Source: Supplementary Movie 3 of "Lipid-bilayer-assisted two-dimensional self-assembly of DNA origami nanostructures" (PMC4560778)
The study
The authors place DNA origami units on a mica-supported bilayer of the zwitterionic lipid DOPC, in buffer containing magnesium, and use high-speed atomic force microscopy (AFM) to study how the units arrange and whether their surface can be modified. The system is cell-free.

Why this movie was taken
It tests modification of a lattice in place. The units are cross-shaped origami with blunt-ended arms, put together into a lattice on the bilayer before filming. Each arm carries one biotinylated staple strand; the four biotins are designed to lie on the same face of the unit, in asymmetric positions. While the same area was scanned, 15 µl of 20 µM streptavidin (a biotin-binding protein) was injected into 135 µl of buffer at 35 s (final 2 µM). Single panel, AFM topography in grey, no fluorescent marker; brighter normally means higher. Field 400 × 300 nm; one frame every 5 s, clock printed in yellow, 0 to 295 s.

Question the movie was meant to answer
Does the lattice surface change after streptavidin is added, and if so, when and where?

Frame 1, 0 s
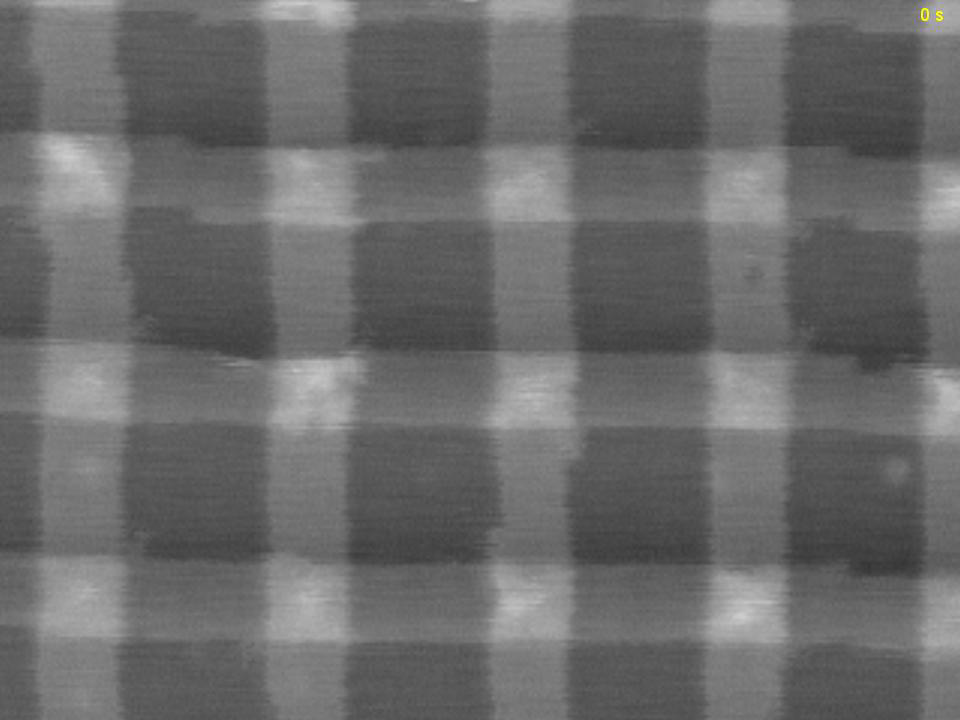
The sample is a cell-free DNA sheet resting on a fluid DOPC membrane. Each cross-shaped origami unit is a folded DNA scaffold, probably held to the zwitterionic lipid headgroups by magnesium ions bridging to its phosphates. Neighbouring units join where their blunt arm ends meet, most likely by base stacking, which is weak and reversible enough to let an ordered lattice form.

At this point, 35 s before injection, the lattice is already assembled: junctions repeat about every 90 nm in both directions, and continuous arms frame open windows onto the bilayer. The junctions stand highest, as expected if the two arm domains cross over each other there. One set of arms looks higher than the other, which may reflect that layering, though line-by-line levelling could exaggerate it. A small pit interrupts one arm roughly midway between junctions, possibly a flaw near an arm-to-arm joint.

The biotins are too small to see, and the arms carry no regular pattern of protrusions, so this is the bare baseline. Streptavidin, a tetramer roughly 5 nm across, should bind as raised spots at defined arm positions, but only if the biotins face the solution rather than the membrane. The frame does not show which face is up.

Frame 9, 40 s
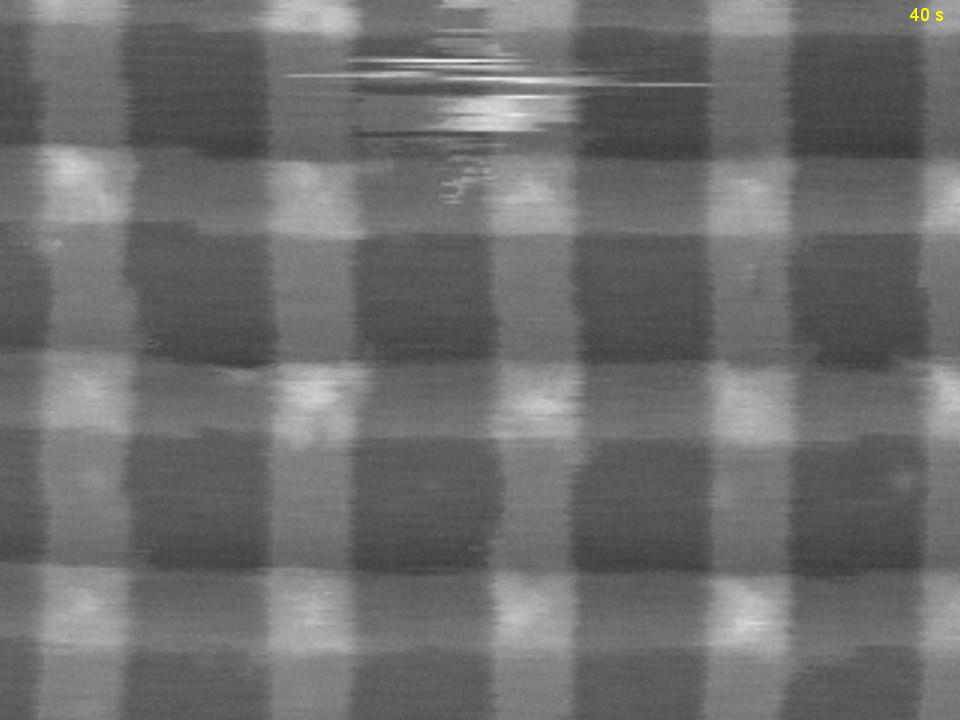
The DNA lattice holds together through injection, and streptavidin has not yet decorated it in any recognisable pattern. Up to 35 s the same junctions and windows persist, and the small pit stays on its arm, varying only in clarity. The units are therefore not visibly exchanging or sliding apart, so the many stacked arm ends together probably hold the sheet in register over the fluid bilayer.

At 35 s a brief streak appears, and at 40 s taller streaks cross one window and its neighbouring arms, with a ragged cluster of raised points on an arm beside a junction. Their line-to-line jumps suggest material moving faster than the scan, possibly the first streptavidin or a loose aggregate, though injection disturbing the tip could also produce the streaks.

At 2 µM, streptavidin typically captures accessible biotin within seconds, so the bare arms elsewhere probably reflect slow mixing and delivery, or biotins facing the membrane. Later frames should separate these.

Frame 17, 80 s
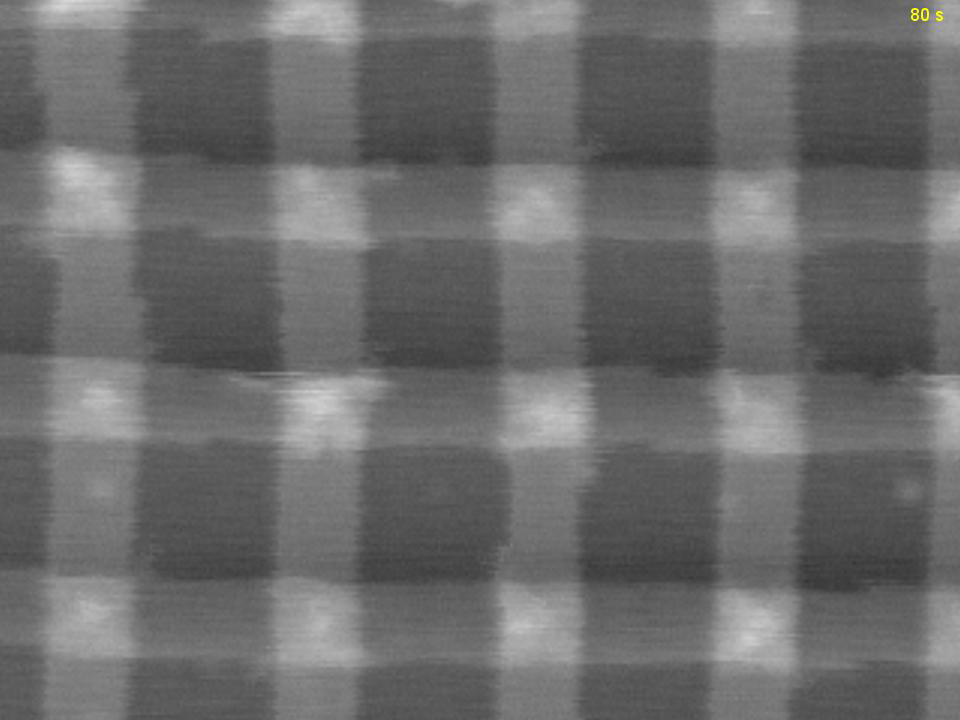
The lattice remains undecorated 45 s after injection. The streaks and ragged cluster seen at 40 s are gone by 45 s and leave the arm beneath them bare and intact, so whatever crossed there was not stably held. A biotin–streptavidin bond should outlast many scans, which makes the earlier suggestion of first streptavidin less likely than a passing aggregate or injection disturbing the tip.

The DNA units keep their junctions and open windows, so neither the added protein nor repeated scanning has visibly loosened the stacked arm ends. The faint raised spot in one window was already there at 40 s and stays put, so it is not a new arrival; the pit only varies in clarity.

Well-mixed 2 µM streptavidin should find exposed biotin within seconds. The delay therefore points to slow delivery to this spot, or to biotins hidden against the membrane. Abrupt later binding would favour delivery.

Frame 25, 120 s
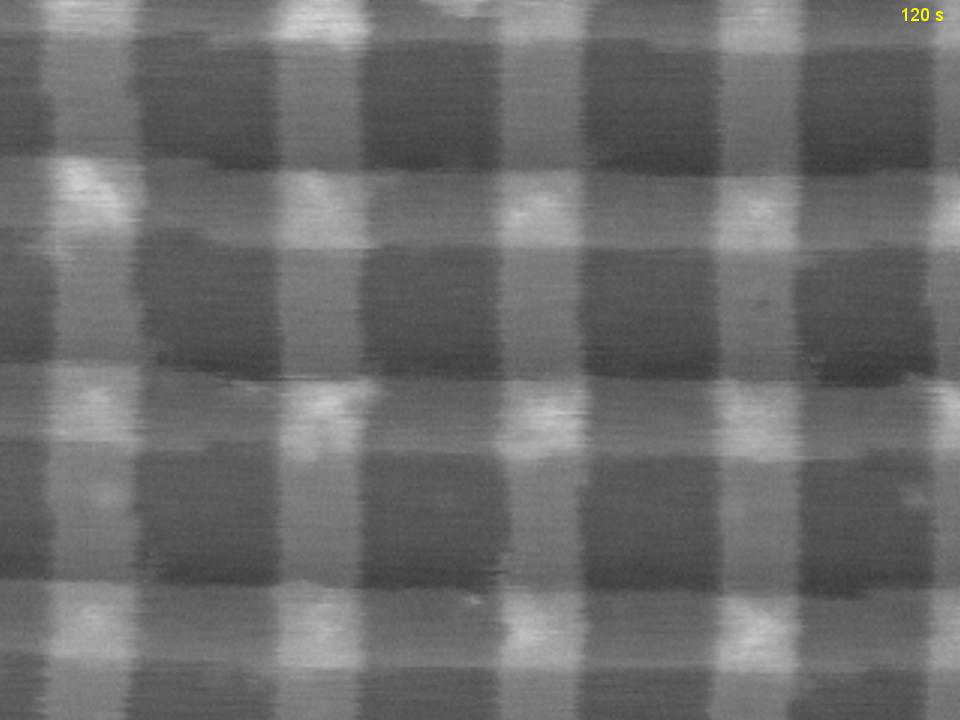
The lattice may have gained its first lasting attachment, but most of the DNA remains bare 85 s after injection. At 100 s a compact raised point appears on the edge of one arm, just beside a junction in the lowest row. It stays there through 120 s, varying in brightness but keeping its place relative to the DNA. It is several nanometres wide, so a single streptavidin held by one biotin is plausible. A nonspecifically stuck particle or a locally frayed staple could look the same, and no matching points mark the equivalent sites on other units.

Unlike the streaks at 40 s, this point persists from scan to scan, so it is a better candidate for real binding. One isolated event does not separate slow delivery from mostly hidden biotins: it could be an early arrival, or one unusually accessible biotin at an arm edge. The surrounding units keep their junctions and windows, so any binding here has not disturbed the stacked arm ends.

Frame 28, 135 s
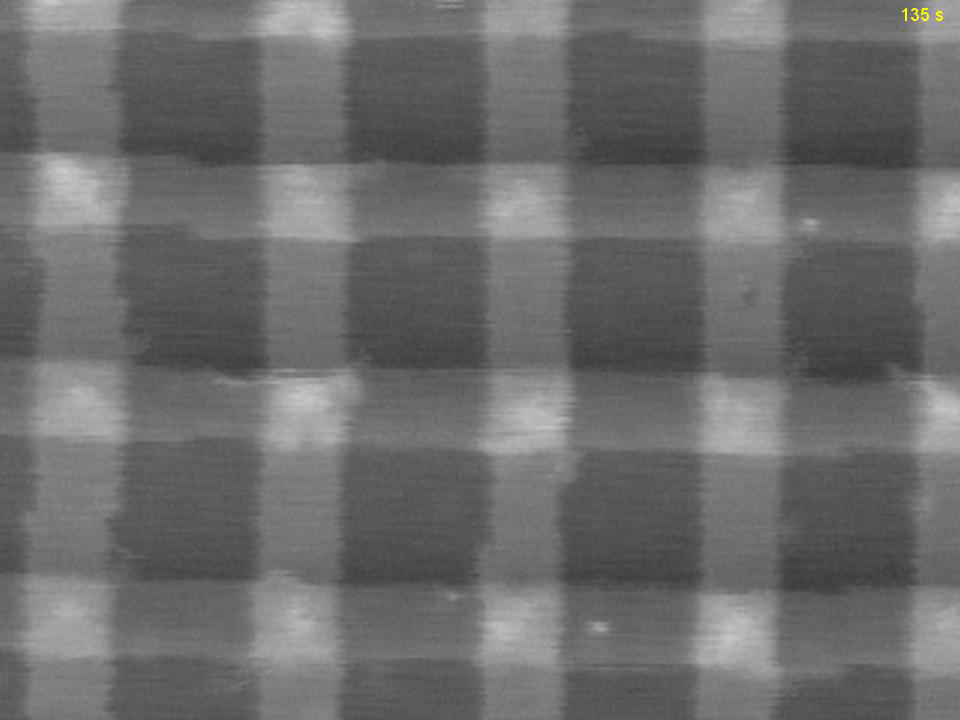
Streptavidin is now probably accumulating on the lattice, one molecule at a time. A compact raised point appears at 125 s on an arm in the uppermost complete row of junctions, and another at 130 s in the lowest row, on the opposite arm of the unit that gained the first point at 100 s. Both keep their place on the DNA through 135 s and the older point remains, though fainter, so nothing has visibly detached.

All three sit on the lower-looking set of arms, about 30 nm from a junction. That shared distance favours designed biotin sites over random sticking, although three points are few. Their sideways positions differ: two lie near opposite arm edges and one near the midline, as asymmetric biotins on differently rotated units could explain.

The whole sheet also begins to glide. Its junctions shift together by about 7 nm between 125 and 135 s, while faint broad bumps, seen in a window and through an arm, do not follow. The bumps are probably defects in or under the membrane, so the DNA seems to slide over the lipid as one piece; scanner drift would carry both.

Continued arrivals strengthen the case for slow delivery and suggest that at least some biotins face the solution. Most units remain bare, and their junctions hold.

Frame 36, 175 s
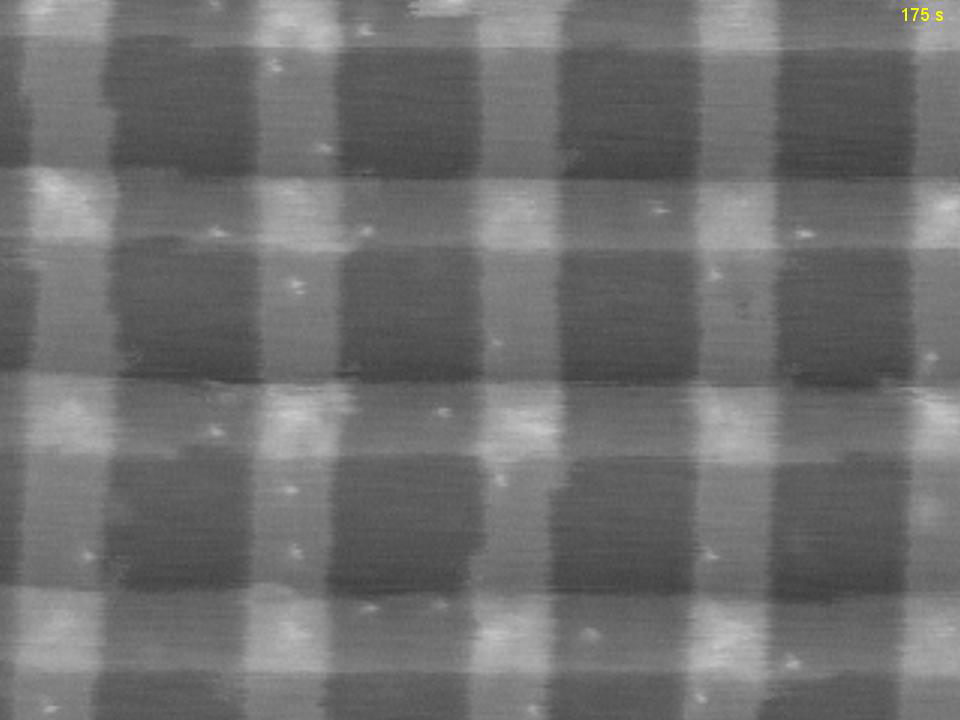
Streptavidin is now filling the lattice's designed biotin sites. The points rise from three at 135 s to about 25 at 175 s, arriving a few per scan and slightly faster toward the end. Both sets of arms now bind, so the earlier restriction to the lower-looking set was probably chance in a tiny sample.

The new points again lie roughly 30 nm from a junction and off the midline on many arms. By 175 s one unit carries a point on each of its four arms, matching its four biotins. The membrane windows gain no compact points, which supports biotin capture over general sticking, and most points persist once bound. A tall, much broader mass does come into view at the edge of a top-row arm from about 145 s; it is too large for one tetramer and is probably an aggregate.

The gradual rise over many scans fits slow delivery, so at least some units have their biotins facing the solution. Several units remain bare, either not yet reached or lying face-down.

The sheet's glide past the fixed bumps reaches roughly 15 nm by 150 s and then nearly stops, and the bound points ride with the DNA. Junctions hold: sites on facing arms are also roughly 30 nm apart, probably too far for one 5 nm tetramer to bridge.

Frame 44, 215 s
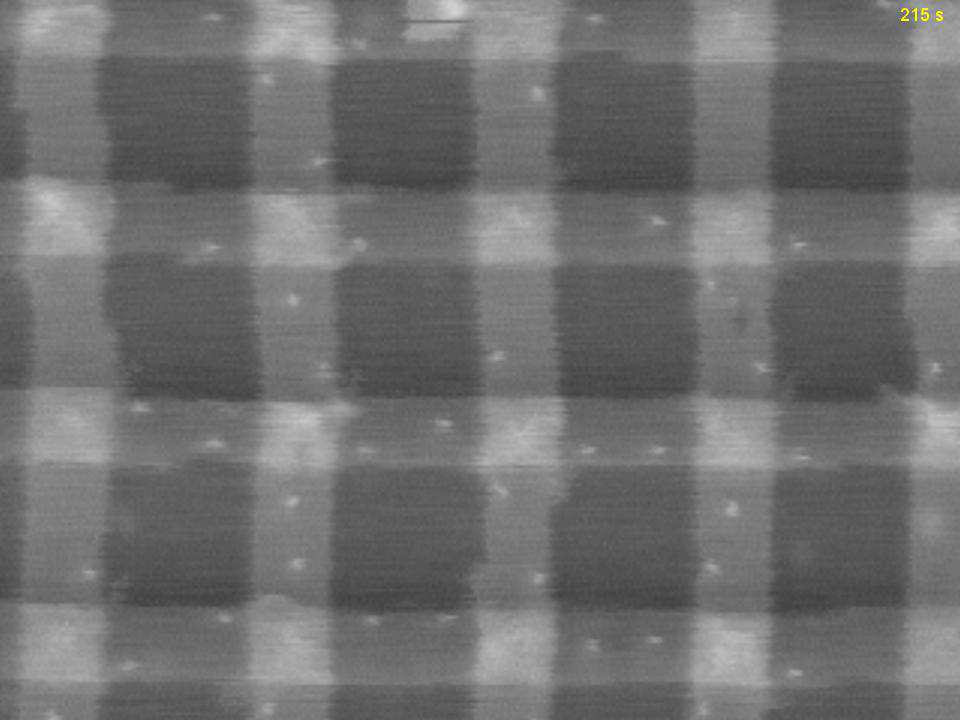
Streptavidin now approaches saturation of the biotins it can reach. Bound points rise from about 25 to about 40, with most arrivals by about 195–200 s and few afterward. Nearly all earlier points persist, so the slowdown probably reflects open sites running out, with little visible dissociation.

Occupancy is strikingly uneven between units. Several, including most in the two lower complete rows, now carry a point on all four arms. Yet in the row above, the central unit remains bare beside neighbours carrying three or four, and the unit at that row's far left is also bare. Delivery should be nearly uniform over 100 nm, so slow delivery alone no longer explains these gaps. Those units probably lie face-down, hiding all four biotins against the membrane, although missing or inactive biotins are possible. Partly filled units may still be filling, or may have defective staples.

The junctions and windows remain intact, so dense decoration has not visibly weakened arm-end stacking.

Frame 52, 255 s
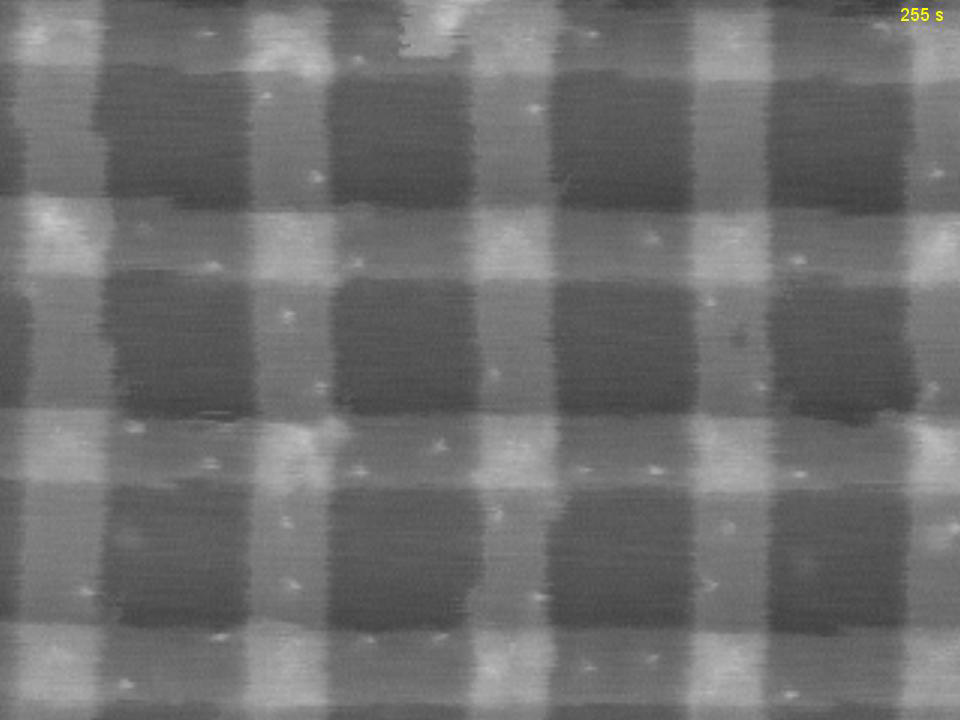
Streptavidin binding has reached a near plateau. Essentially all the roughly 40 points seen at 215 s remain at the same places on the DNA, so the protein is firmly held on this timescale, as expected for biotin–streptavidin. Changes in a point's sharpness between scans need not mean release.

The few late additions occur on units that had looked bare. A faint raised spot appears by 230 s on the arm leading inward from the far-left unit of the uppermost complete row, and recurs in most later scans. A clearer one appears by 250 s on the upper arm of the far-right unit in the same row. Both lie about 30 nm from a junction, consistent with biotin sites.

The far-left spot stands out only about half as strongly as the neighbours' points, whereas the far-right one looks like them. The far-right unit therefore probably had an exposed biotin that filled late. The far-left unit could instead be face-down, with streptavidin lodged partly beneath its arm, or its biotin may be held differently; one faint spot cannot decide. The central unit stays bare among decorated neighbours, so face-down placement remains its likeliest explanation. The arm-end joints still hold.

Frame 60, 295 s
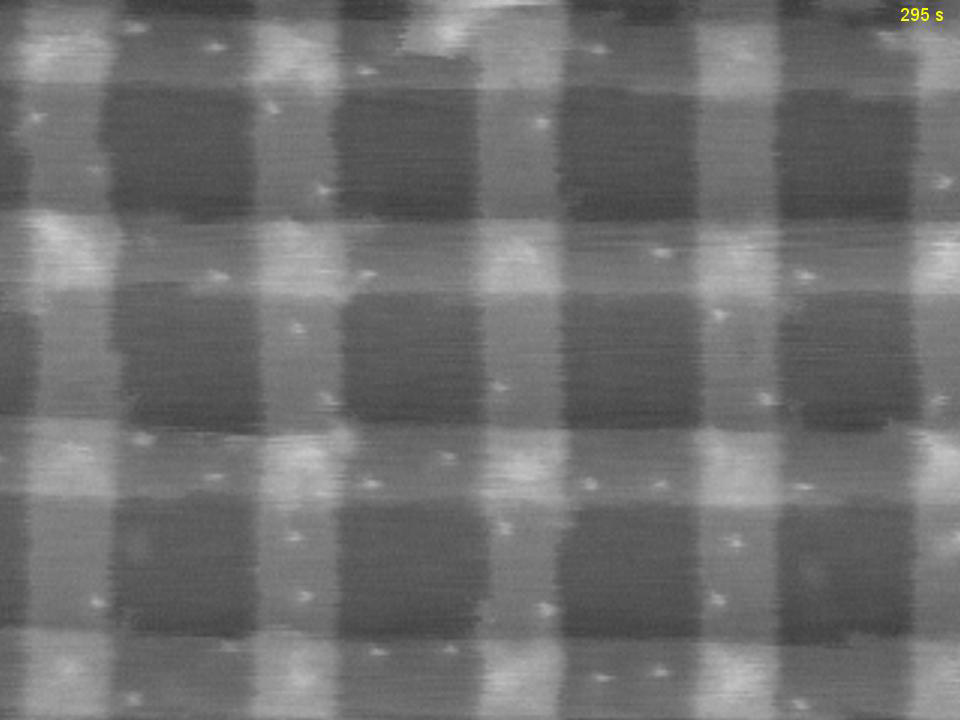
Streptavidin decoration stays near saturation to the end, with nearly every point seen at 255 s still at its site on the DNA 40 s later. That retention suits the very slow release known for biotin–streptavidin. Fast AFM scanning can pull singly held streptavidin off DNA origami (PMC7496922), so the tip is probably also acting gently here.

A few sites still fill late. At 260 s a bright point appears on an arm of the leftmost unit in the top row, bare in the preceding scans, and it stays to the end. At 290 s a fainter point appears on the upper arm of the far-left unit in the uppermost complete row, and it is there again at 295 s. A clear point joins it at 295 s on the facing arm of the unit above, too late for persistence to be checked. All lie roughly 30 nm from a junction, as biotin sites should.

The far-left unit now carries two points, both faint, and their sideways offsets fit the mirror image of the pattern on fully decorated units better than the pattern itself. That favours a face-down unit whose hidden biotins were reached slowly, though two points are thin evidence.

The central unit remains bare, so its biotins probably face the membrane or are missing. No compact points settle in the windows and the junctions hold: streptavidin has modified the lattice without visibly disrupting arm-end stacking.

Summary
Cross-shaped DNA origami units lie on a magnesium-containing DOPC bilayer. Their blunt arm ends meet, probably by base stacking, to form a lattice repeating about every 90 nm. Streptavidin, injected at 35 s, can bind the biotin on each arm if it faces the solution.

The arms stay bare at first; streaks at 40 s leave nothing attached. A first lasting point appears at 100 s and two more by 130 s. Binding then accelerates to about 25 points at 175 s and about 40 at 215 s, with most arrivals over by 195–200 s. Delayed onset despite 2 µM streptavidin suggests slow delivery to this spot; the paper's second streptavidin movie (Supplementary Movie 4) shows a similar lag of roughly a minute after injection. The later slowdown suggests accessible biotins running out. A few late captures follow up to 295 s.

Nearly all points persist, as expected from very slow biotin–streptavidin release. The junctions and windows survive, so protein binding modifies the lattice without visibly breaking its stacked joints.

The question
Yes: the lattice surface changes after streptavidin addition, and the movie shows when and where clearly. The frames at 0 and 80 s show bare arms. The first lasting points, from 100 s, are visible at 135 s; most binding occurs between about 135 and 200 s, and the frames at 215 and 295 s show the plateau.

The points are about 5–7 nm wide and sit on arms about 30 nm from junctions, often off the midline, up to four per unit. None appears as a compact point in the windows; one much larger mass at the edge of a top-row arm is probably an aggregate. This matches four designed biotins. Identification as streptavidin remains inferential, because no biotin-free lattice is shown. Why delivery lagged and why some units stay bare is answered only partly.

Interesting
1. Streptavidin reveals each unit's rotation. In seven units whose four points could all be mapped, the sites follow one asymmetric order around the unit, offset from the arm midline by about 10, 10, 2 and −8 nm. All seven have the same handedness, and all four quarter-turns occur. Blunt-end joining therefore seems to ignore rotation while most units share a face. Fairly confident for this patch; test by mapping more units, or by marking one arm.

2. Some units may lie face-down. The central unit of the uppermost complete row stays bare among decorated neighbours, and the far-left unit of that row gains only two late, faint points, in positions that fit the mirror-image pattern. Missing or inactive biotins are the alternative. Low to moderate confidence; test with hairpin markers on one face, or biotins on both.

3. The lattice slides as a whole over its support. Faint, broad bumps hold their place relative to junctions until about 120 s, then end up displaced by about 23 nm. About 15 nm of this comes between 125 and 150 s, when the junctions jump together in the scan and the bumps do not follow. They are probably defects in or beneath the membrane, with the sheet gliding on fluid lipid; scanner drift alone would move both equally. Moderate confidence in the sliding, low in its cause, which could be tip drag; test with fixed mica landmarks, gel-phase lipid and varied tip force.

